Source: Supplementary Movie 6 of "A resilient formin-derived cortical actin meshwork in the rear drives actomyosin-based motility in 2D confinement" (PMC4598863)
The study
The authors examine formin A (ForA) of the amoeba Dictyostelium discoideum, asking what it does to actin and what part it plays in the cell cortex and in migration. Formins are a family of proteins that can act on actin filament assembly.

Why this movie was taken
It is part of the test-tube characterisation of ForA. There are no cells. Purified rabbit muscle actin, 10% labelled with Atto488, is imaged by TIRF microscopy in a coated flow chamber, so bright lines are single actin filaments near the glass. Both panels contain 5 µM Dictyostelium profilin I (PFN). Left: actin and profilin only (control). Right: the same plus 10 nM ForA-C, a purified C-terminal fragment of ForA (residues 635-1,218). White arrowheads mark filament barbed ends. The labels say 2 µM actin, but the caption and methods say 1 µM. The printed clock (min:s) runs from 00:00 to 03:00, about 2 s per frame. Scale bar 10 µm; by this bar each panel is about 40 µm wide, although the caption mentions an 80 × 80 µm area.

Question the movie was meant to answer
In the presence of profilin, how does filament growth at barbed ends compare with and without ForA-C?

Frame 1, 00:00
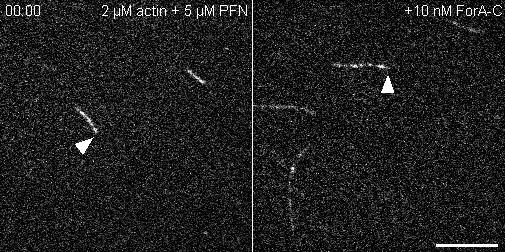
Actin filaments are polar polymers that gain subunits mostly at their fast-growing barbed ends. With profilin in excess, most free monomers should be profilin-bound; from other work, profilin-actin adds to barbed ends but poorly to pointed ends, and it suppresses spontaneous nucleation. In other formins, an FH2 dimer rides the elongating barbed end while the flexible FH1 segments capture profilin-actin and hand it over. ForA-C probably contains this machinery, so the experiment asks whether it slows, blocks or speeds barbed-end growth when monomers arrive with profilin.

Both reactions already contain filaments. The control has two clear short ones: the marked filament is about 5 µm long and the other about 4 µm, consistent with sparse nucleation. With ForA-C, the marked filament is about 9 µm, and several others are long and fainter. In other formin assays, dim segments can mark formin-driven growth because labelled actin is incorporated less efficiently, but distance from the glass could also explain the faintness here.

The greater lengths hint at faster growth, yet a single frame gives no rate, and the time since mixing is unknown. ForA-C itself is unlabelled, so its presence at any end must be inferred from how that end grows.

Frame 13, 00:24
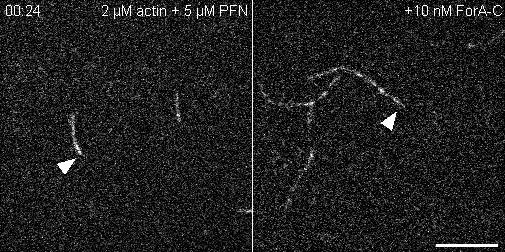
With profilin present, ForA-C speeds elongation and does not cap the filaments. The control's marked filament grows from about 5 to 6.5 µm and its neighbour gains about 1 µm, roughly 15–20 subunits/s. With ForA-C, the marked filament reads about 13.5 µm at 00:04 and 17 µm at 00:24. Bright speckles along it serve as fixed marks in the polymer: they keep their spacing, while the arrowhead end moves about 3 µm beyond them in 24 s. All the gain is therefore at the barbed end, at about 0.12 µm/s, or 45 subunits/s at the known 370 subunits per µm. Probably a ForA-C dimer rides this end and feeds it profilin-actin faster than diffusion alone delivers it.

The earlier 9 µm length was probably too low: the jump to 13.5 µm within 4 s lies at the trailing end, where part of the filament was likely outside the TIRF field.

Filaments bend and drift thermally, so tip displacement is not growth. The junctions with ForA-C form when separate filaments meet, making branching unlikely. The newest stretch at the marked end is faint, as expected if ForA-C passes on less labelled actin, but much of the older filament is equally faint.

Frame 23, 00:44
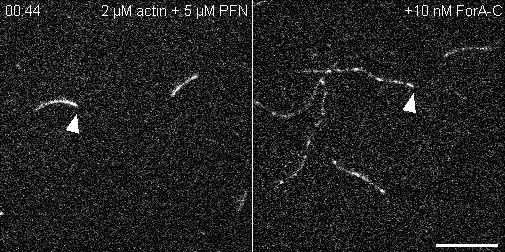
The marked ForA-C end slows at about 00:28. Measured against the speckles behind it, this barbed end adds only some 0.8 µm between 00:28 and 00:44, about 18 subunits/s, well below its earlier 45 and close to the control. The newest micrometre is also brighter than most of the polymer behind it. ForA-C may have left the end, so that profilin-actin now joins by diffusion; a bound formin that has stopped accelerating is an alternative, since ForA-C is unlabelled.

Without ForA-C, the control's marked filament grows from about 6.5 to 7.2 µm and its neighbour from 4.5 to 5.3 µm, roughly 10–15 subunits/s, near what the known barbed-end rate constant predicts for 1 µM actin. The long ForA-C filament crossing below the marked one may gain nearly 3 µm, but its upper end overlaps others.

A new filament appears at 00:34 about 5 µm long and reaches 10 µm by 00:36, then lengthens little. That jump far exceeds polymerisation, so an existing filament probably settled onto the glass. Filament contacts also slide past one another, further supporting crossings rather than branches.

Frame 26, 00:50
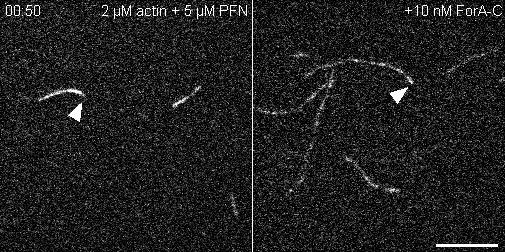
Elongation in six seconds is near the measurement error in both reactions, but the marked ForA-C end remains in its slow state. It lies about 1.3 µm farther from the speckles than at 00:28, an average near 20 subunits/s over those 22 s, little more than profilin-actin adds in the control. At 45 subunits/s it would have gained over 2.5 µm. The polymer made since then forms a bright stretch at the tip, brighter than most of the filament behind it. Slow, bright growth would fit a barbed end without ForA-C, taking labelled actin straight from solution, though this remains an inference. The control's marked filament measures roughly 7.3 to 7.8 µm, and its neighbour stays near 5.4 µm.

Thermal bending dominates the view. The control filament buckles sharply at 00:46, is nearly straight at 00:48 and arched again by 00:50, without breaking. Actin's known persistence length, about 10 µm, allows such fluctuations, so most of its length is probably only loosely held near the glass. The marked ForA-C filament likewise changes from wavy to a smooth arch. A short segment near its trailing end at 00:50 could be another filament dipping into the TIRF field; its abrupt appearance is not evidence of nucleation.

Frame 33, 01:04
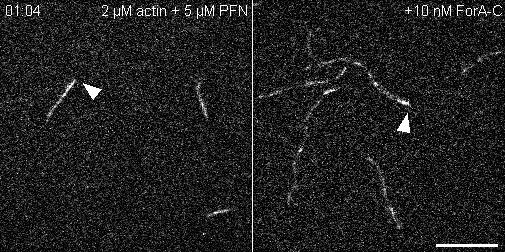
Two ForA-C filaments now grow at different speeds. The lower free filament lengthens fairly steadily from about 11 to 13 µm, roughly 45–50 subunits/s, and the polymer it adds beyond its bright lower end is faint. The marked filament gains only about 0.6 µm past its speckles, some 16–18 subunits/s, and its newest stretch stays bright. In the control, the marked filament stays near 7.7–8 µm and its neighbour gains about 0.6 µm, so profilin-actin alone adds at most about 15–17 subunits/s.

The marked ForA-C end is thus growing like a control end beside one growing about three times faster. Probably only some barbed ends carry a working ForA-C dimer at any moment. The pairing of fast with faint and slow with bright fits a formin that delivers labelled actin less efficiently, because the dye is expected to weaken profilin binding.

The short segment beside the marked filament's trailing end persists and lengthens to about 4 µm. The trailing end stays the same distance behind the speckles, so the segment is probably a separate filament.

The two long filaments touching near the arch separate, rejoin and separate again, confirming a contact between independent filaments, not a branch.

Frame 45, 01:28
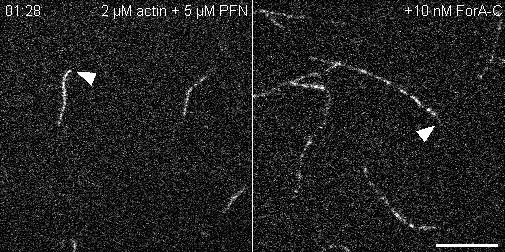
The marked ForA-C end switches back to fast growth. Until about 01:10 it still adds actin at the control's pace; from then to 01:28 it extends some 4 µm past its speckles, about 80 subunits/s and roughly five times the control rate. The new polymer is clearly fainter than the bright stretch made during the slow period, and it stays faint while the filament bends, so the difference lies in the polymer more than in height above the glass. A ForA-C dimer probably bound this end and began feeding it profilin-actin, with labelled monomers under-represented. With a similar 1 µM actin and 5 µM profilin mixture, another formin gives fast growth while bound and slower growth once it leaves (PMC5969902).

The lower free filament lengthens from about 13 to 16.5 µm, near 55–60 subunits/s. In the control, the marked filament and its neighbour each gain about 1–1.5 µm, roughly 15–20 subunits/s.

Averaged since 00:04, the marked ForA-C filament has grown at about 33 subunits/s, roughly twice the control, but that average mixes two distinct speeds. Filaments newly seen near the field edges appear already long, so they do not show ForA-C nucleating actin.

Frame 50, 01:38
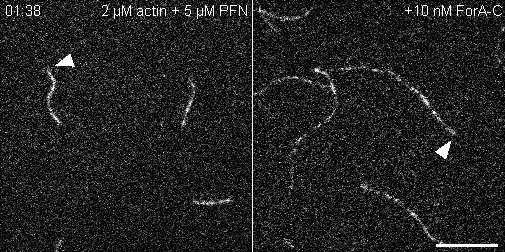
The marked ForA-C end finishes its fast run. A bright patch, laid down during the slow period before 01:10, serves as a natural reference: the stretch from patch to tip lengthens by nearly 2 µm by about 01:34, close to 80 subunits/s, and then by almost nothing to 01:38. The patch and the faint stretch beyond it persist, as expected if new subunits join beyond existing actin at the arrowhead. Loss of ForA-C from the end would explain the change, but the formin itself is invisible.

The lower free filament also lengthens little, staying near 16.5–17 µm at perhaps 20 subunits/s until its end reaches the field margin and scale bar. The two ends change speed at different times, which argues against the shared monomer pool running down. In the control, the marked filament measures about 9 to 9.3 µm, compatible with slow profilin-actin addition but within error, and its neighbour shows no clear gain.

With ForA-C, the hooked filament's sharp bend relaxes into a smooth curve as its contacts shift, again fitting separate, flexible filaments. Its length stays near 23 µm, so not every filament shows resolvable acceleration here.

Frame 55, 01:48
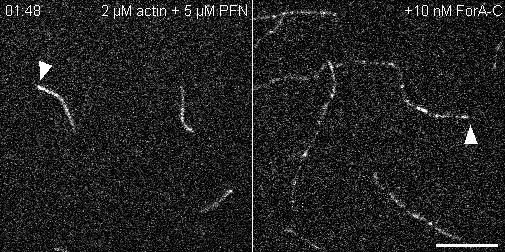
The fast and slow roles are now exchanged between the two ForA-C filaments. On the marked filament, the patch-to-tip stretch gains about 0.5 µm, near the control's pace, and the newest polymer at the arrowhead is bright again. The lower free filament speeds up: beyond its central bright patch, the stretch to its lower end was about 6.5 µm at 01:34 and is nearly 10 µm at 01:44, both with the end clear of the scale bar. That is roughly 100 subunits/s, and the added stretch is faint. The other side of the patch stays near 9.5 µm, so the lower end is the barbed one. Ends in the same solution growing at such different speeds fit ForA-C joining and leaving individual barbed ends, though its presence is inferred.

The hooked filament reaches about 25 µm, so its earlier lack of gain may have reflected its faint lower end. A gap in it at 01:40 closes by 01:42, as expected if a stretch briefly left the TIRF field, not if it was severed.

Control filaments bend but gain no more than about 0.3 µm, consistent with slow profilin-actin addition.

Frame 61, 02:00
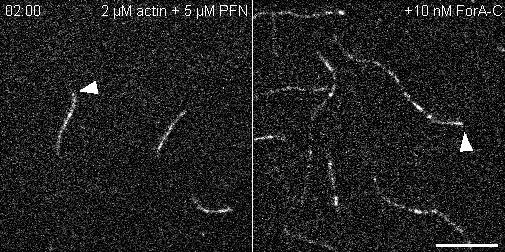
The marked ForA-C filament shows that its growth has come from the arrowhead end. Its trailing end slides free of the hooked filament, so its full length is readable at about 26 µm, up from 23 µm at 01:28. The stretch behind the bright patch stays near 18 µm, so the gain lies between patch and tip, as expected for barbed-end addition. Within these 12 s that stretch gains only about 0.3 µm, to just over 8 µm, compatible with the control's 16 subunits/s, and the tip stays bright. Slow, bright growth since about 01:34 favours an end without working ForA-C rather than a complete stop.

The lower free filament's barbed side measures about 10.5 µm at 01:50 and then changes little, so its fast run has also ended or its faint tip is no longer visible. The hooked filament may gain 1 µm, near error.

An 8 µm filament appears between 01:58 and 02:00, too quickly for polymerisation, so it probably settled from solution. The hooked filament's own faint lower end is visible beside it. In the control, the marked filament gains at most about 0.3 µm, consistent with slow profilin-actin addition.

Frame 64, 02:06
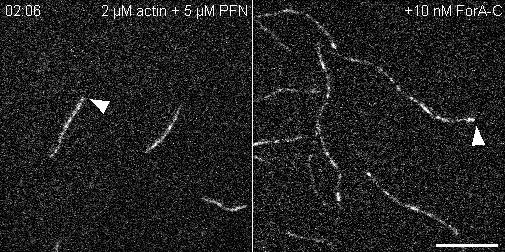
Neither reaction shows elongation that can be resolved in these six seconds; thermal motion and sliding dominate. The marked ForA-C end has grown at roughly the control's pace since about 01:34, so only about 0.3 µm is expected. Its patch-to-tip stretch reads 8–8.7 µm, and its tip advances mainly because the filament shifts. The lower free filament fluctuates between about 18 and 20 µm, probably as its faint ends leave the TIRF field. In the control, the marked filament buckles at 02:04 and straightens by 02:06, at about 10–10.9 µm, compatible with slow profilin-actin addition.

The 8 µm filament that settled from solution swings against the hooked filament, and the two look like one continuous line of about 26 µm by 02:06. The hooked filament's own faint lower end still hangs beside it, so this is a contact between two filaments. Whether their ends have annealed cannot be told from one touch.

With ForA-C, the uppermost filament's free end swings onto the marked filament's trailing end. That contact alone does not show annealing.

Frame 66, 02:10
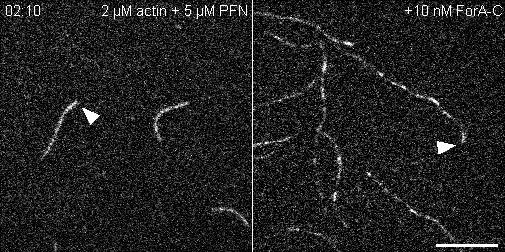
The marked ForA-C barbed end remains slow. Its patch-to-tip stretch measures 8.2–8.4 µm, with no resolvable gain in four seconds, as expected at the control's 16 subunits/s. Over the longer run since about 01:34 it has added only some 1.5 µm, where the earlier fast rate of about 80 subunits/s would have added nearly 8. The last 2 µm are now a bright stretch, resembling the bright polymer made during the slow period from 00:28 to 01:10. ForA-C detachment explains both the speed and the brightness most simply; monomer shortage does not, because the control keeps growing and the lower free filament ran fast after 01:36. The tip now curls sharply, so its displacement is bending, not growth.

The uppermost filament's bright end slides off the marked filament, showing that their contact had not annealed. The hooked filament and the piece that settled at 02:00 still look like one line of about 27 µm, while the hooked filament's own faint lower end hangs beside it, creating a fork through contact, not branching.

In the control, the neighbour curls into a hook without breaking, and neither filament lengthens measurably.

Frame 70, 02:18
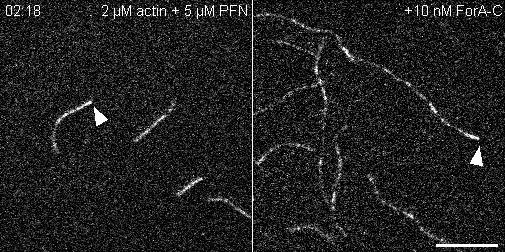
The marked ForA-C barbed end keeps adding subunits slowly. Its patch-to-tip stretch reads about 8.5 µm at 02:10 and 9 µm at 02:18; the gain is near the measurement error but matches the roughly 0.35 µm expected at the control's pace. Since about 01:34 the same pace has held, so this end has not stopped: it grows like a barbed end taking profilin-actin directly from solution, and its newest stretch stays bright. Most of the tip's displacement comes from its curl straightening.

The hooked filament and the piece that settled at 02:00 separate: they lie apart side by side at 02:12–02:14, touch at 02:16, then the piece's upper end swings clear. Their apparent joining was a contact without annealing.

In the control, a third filament goes from about 1.4 to 4.7 µm within 2 s, far too fast for profilin-actin addition, so it probably settled onto the glass. The marked filament and its neighbour bend without measurable growth.

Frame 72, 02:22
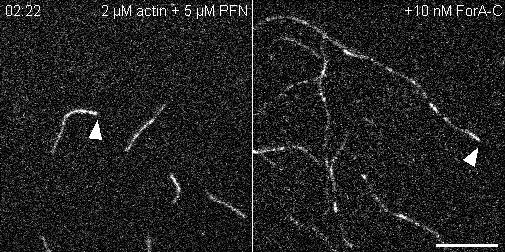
Neither reaction shows resolvable elongation in these four seconds. With ForA-C, the marked filament's patch-to-tip stretch reads about 9, 8.6 and 9 µm; at the slow, control-like pace held since about 01:34, only 0.2 µm was expected, well within error. Its last 2 µm or so remain bright up to the tip.

The lower free filament seems to lose about 2 µm from its barbed side, which would require nearly 200 subunits/s to leave. Known actin dissociation is only a few subunits per second, so its faint end probably rose out of the TIRF field; severing is less likely.

The hooked filament again touches the separate piece, whose free upper end makes a fork, further favouring two crossing filaments.

In the control, the newly arrived filament swings around and bends but stays near 4.7 µm, supporting the idea that it settled onto the glass. The marked filament stays near 11 µm, and its neighbour's apparent gain is within the uncertainty of its faint end.

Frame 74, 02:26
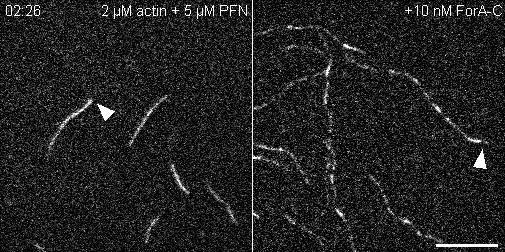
The marked ForA-C barbed end probably begins another fast run. At 02:22 its bright stretch runs right up to the tip; at 02:24 and 02:26 a faint piece, about 1 µm long by 02:26, extends beyond it. Adding that much in about 4 s takes some 80–90 subunits/s, the speed this end reached between 01:10 and 01:34, when it also laid down faint polymer. Renewed binding of ForA-C would explain both. Part of the tip dipping back into the TIRF field could look similar over so few frames, so this is not yet secure.

The lower free filament keeps about 9.5 µm on the upper side of its patch, supporting that side as the slow, pointed one; its barbed side again runs into the scale bar.

Contacts between the ForA-C filaments keep releasing. The uppermost filament's bright end splits from the marked filament's trailing end, and a filament that touched the hooked one at 02:22 has a free end by 02:24. Both fit transient crossings, not annealing or branching.

In the control, the marked filament unbends at about 11.3 µm without measurable growth, and a filament of about 5 µm drifts in from the margin.

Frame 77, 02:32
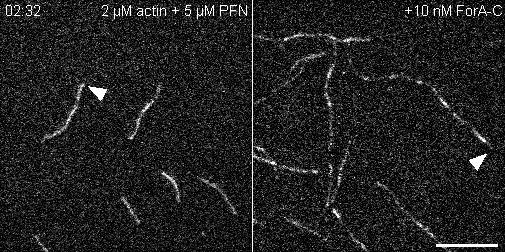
The marked ForA-C end is growing fast again. The faint piece beyond its bright stretch persists at 02:28, 02:30 and 02:32 and has lengthened to roughly 1.5–2 µm since 02:22, about 50–60 subunits/s, against 17 over the preceding 45 s. The patch-to-tip stretch now reads about 10–10.5 µm. Fast growth again comes with faint polymer, as before 01:34, which favours ForA-C feeding in less labelled profilin-actin over a tip merely lifted off the glass. Height does vary here, since a gap just behind the bright stretch at 02:28 closes by 02:30, but a gap that closes within seconds differs from a faint stretch that persists.

The separate piece peels away from the hooked filament until both run side by side, strengthening the case for two filaments rather than a branch.

In the control, the marked filament bends from an arch into an S at about 12 µm and its neighbour stays near 10 µm, neither measurably longer, as expected for slow profilin-actin addition. The short filament that drifted in swings around at about 5 µm, showing it is only loosely held.

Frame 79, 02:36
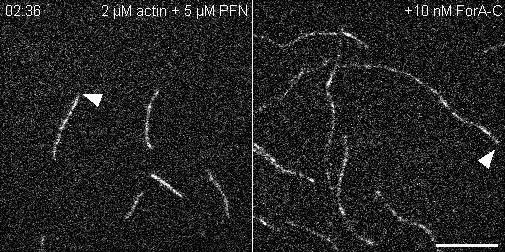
The marked ForA-C end completes a short fast run. Its patch-to-tip stretch measures about 10.5, 11.2 and 10.9 µm; within four seconds little is resolved, but since 02:22 it has gained about 2 µm, roughly 50–60 subunits/s. A second bright patch, formed during the slow period before 02:22, gives a cross-check. It stays about 8 µm from the first, so the actin between them is not lengthening, and 2.3–2.9 µm of filament now lies beyond its centre. That outer stretch is mostly newer polymer. It is still fainter than the patch just behind it, but its very tip looks brighter by 02:36, as it would if ForA-C had just left and slower growth resumed. One or two frames cannot establish that, and a small change in height could do the same.

In the control, the marked filament reads nearer 11 µm than 12 as its wave straightens, and its neighbour about 9.5 µm; such apparent losses show the measurement error, not depolymerisation. A short filament swings through a wide angle at about 5 µm, again only loosely held.

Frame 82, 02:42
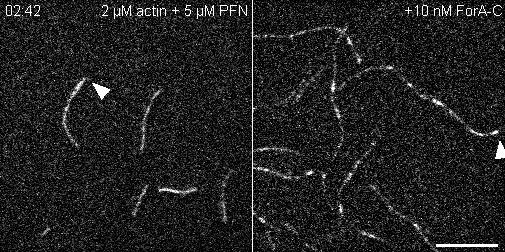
The marked ForA-C end has probably slowed again. Its patch-to-tip stretch reads about 11, 10.9, 11.1 and 11.5 µm, a gain no larger than the error and compatible with the control's 16 subunits/s, but well below the 1 µm expected at the 55 subunits/s of 02:22–02:34. By 02:42 the last micrometre curls and shines as brightly as the patch made before 02:22, while a fainter stretch of about 1 µm stays between them. Both now lie on one continuous piece of filament, so uneven labelling explains the pattern better than height does: faint where this end grew fast, bright where it grew slowly. The curl, not polymerisation, accounts for most of the tip's movement.

With ForA-C, the hooked filament sweeps against a filament entering from the margin at 02:38, seeming to form one continuous loop, then is separate by 02:40. That margin filament then resolves into two strands, so it was probably two filaments lying together. These contacts release too quickly to suggest stable annealing.

In the control, the marked filament reads about 12 µm from 02:38 onward and its neighbour 10–10.5 µm; the 02:36 values were probably low because faint ends were missed, so neither shows resolvable profilin-actin addition.

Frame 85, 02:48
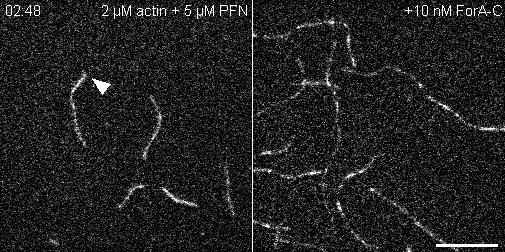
With ForA-C, the marked barbed end leaves the imaged area, so its growth can no longer be measured. The filament shifts outward as its curl straightens, reaching the margin by 02:46; at 02:48 at least 11.5 µm lies beyond its bright patch, so only a lower limit remains.

The whole movie still separates the reactions. From 00:04 to 02:44 the marked ForA-C filament grew from about 14 to 29 µm, averaging about 35 subunits/s, while the control's averaged about 16. That twofold average hides two states: fast runs of about 45–80 subunits/s before 00:28, from 01:10 to 01:34 and from 02:22 to 02:34, and slow spells near 17 subunits/s between them. The slow speed matches the control, so ForA-C probably accelerates the barbed end three- to fivefold while bound and leaves it to grow freely in between.

The piece once mistaken for the hooked filament's lower part shows a gap of about 2 µm at its bend. That stretch may have left the TIRF field; one frame cannot exclude severing.

In the control, two short filaments line up almost end to end at 02:46 but part again without annealing, and none lengthens measurably.

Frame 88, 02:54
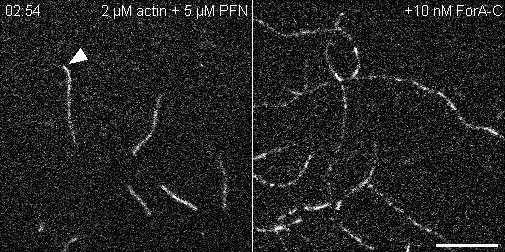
Slow profilin-actin addition remains the only growth compatible with the control: the marked filament reads about 12.7 µm at first and 13 µm at the end, near the 0.26 µm expected at 16 subunits/s but within error, and its neighbour stays near 11 µm. With ForA-C, the marked barbed end remains outside the imaged area, so these six seconds offer no new rate there.

The gap in the bent ForA-C piece persists at about 3 µm while the upper part swings. This makes the temporary TIRF loss I suggested at 02:48 less likely. Two separate filaments, or a severed one, fit better.

The uppermost ForA-C filament curls down onto the marked filament's trailing end and crosses the hooked one, closing an apparent ring. The hooked filament's upper tip appears to extend roughly 4 µm, far too fast for polymerisation, so sliding or a faint end coming into view probably explains it. The ring reflects flexible filaments in contact, not evidence that ForA-C crosslinks them.

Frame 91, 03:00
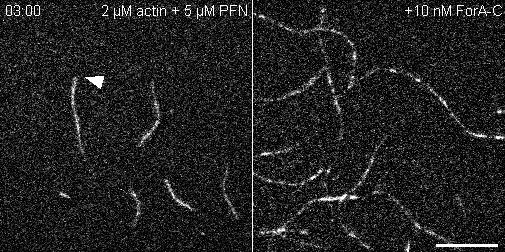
Neither reaction resolves new growth in its last six seconds, so the answer rests on the whole movie. In the control, the marked filament reads about 12.4–13.6 µm as it bends, averaging 15–17 subunits/s from its initial 5 µm. That lies between the roughly 10 and 20 expected for 1 and 2 µM actin, so the match with 1 µM I noted at 00:44 cannot settle which concentration was used.

With ForA-C, the marked filament has nearly 30 µm in view before it leaves the imaged area, only a lower limit. Its average was about twice the control's, built from fast runs that laid down faint polymer and slow, control-like spells that laid down bright polymer. This fits a formin that stays processively at the barbed end for some tens of seconds, passes it profilin-actin and then lets go. ForA-C was never seen directly, though, and nothing in these two panels tests whether it needs profilin.

The ring opens as a strand that had looked continuous with the marked filament's trailing end shifts away, again showing contact without annealing. Lower down, a bright 6 µm stretch forms within seconds, probably where two filaments overlap.

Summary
Actin filaments lengthen mainly at their barbed ends, here supplied largely by profilin-bound monomers. In the control, addition was slow and even: the marked filament grew from about 5 µm at 00:00 to about 13 µm at 03:00, some 16 subunits/s, and its neighbour at 17. With 10 nM ForA-C, the marked filament grew from about 14 µm at 00:04 to 29 µm by 02:44, just before its barbed end left the imaged area, averaging about 35 subunits/s. Bright patches fixed in the polymer place all of that growth at the arrowhead end and show that it alternated. Fast runs (about 45 subunits/s until 00:28, 80 from 01:10 to 01:34, 50–60 from 02:22 to 02:34) laid down faint polymer; slow spells between them ran near 17 subunits/s, the control rate, and laid down polymer about twice as bright. Probably a ForA-C dimer rides the barbed end during the fast runs, its FH1 segments passing it profilin-actin, and is absent in the slow spells. Most other motion was thermal bending, sliding and filaments settling onto the glass; no crossing proved to be a branch, and no annealing was established.

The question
With profilin present, barbed ends grew about twofold faster on average with ForA-C, and three- to fivefold faster during fast runs. The marked filaments at 00:00 (00:04 for ForA-C), 01:28 and 02:32 show the gap widening. A second ForA-C filament, lengthening from about 11 to 16.5 µm between 00:50 and 01:28, agrees, and it too slowed and sped up, at different times. Few filaments were measurable, and absolute rates depend on the scale bar, which conflicts with the caption. ForA-C is unlabelled, so processive riding is inferred. There is no profilin-free panel here, but in the study's companion nucleation movie, without profilin, filaments with 10 nM ForA-C grew near 15 subunits/s, like that movie's control, and were evenly bright. Acceleration therefore probably needs profilin, though which filaments there carried ForA-C is unknown.

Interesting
1. Growth with ForA-C looks switched, not graded. The slow speed equals the control's and two ends change speed independently, which favours ForA-C leaving and rejoining over monomer running down. Another formin shows fast growth while bound and slower growth after leaving, in 1 µM actin with 5 µM profilin (PMC5969902). Confidence is moderate; labelled ForA-C in a second channel would test it.

2. Faint and bright stretches record the filament's history (01:28, 02:10, 02:42). They stay fixed in the polymer through bending, and faint stretches match fast growth on two filaments, so uneven incorporation of labelled actin through ForA-C is likelier than height above the glass. Confidence is moderate to high. Varying the labelled fraction, or labelling filaments after growth, would test it.

3. The ForA-C field ends with more filaments, but newcomers arrive already long, so nucleation is not seen here. The companion movie, without profilin, does show more filaments forming as ForA-C increases. Counting filaments fixed soon after mixing with profilin would show whether nucleation persists.

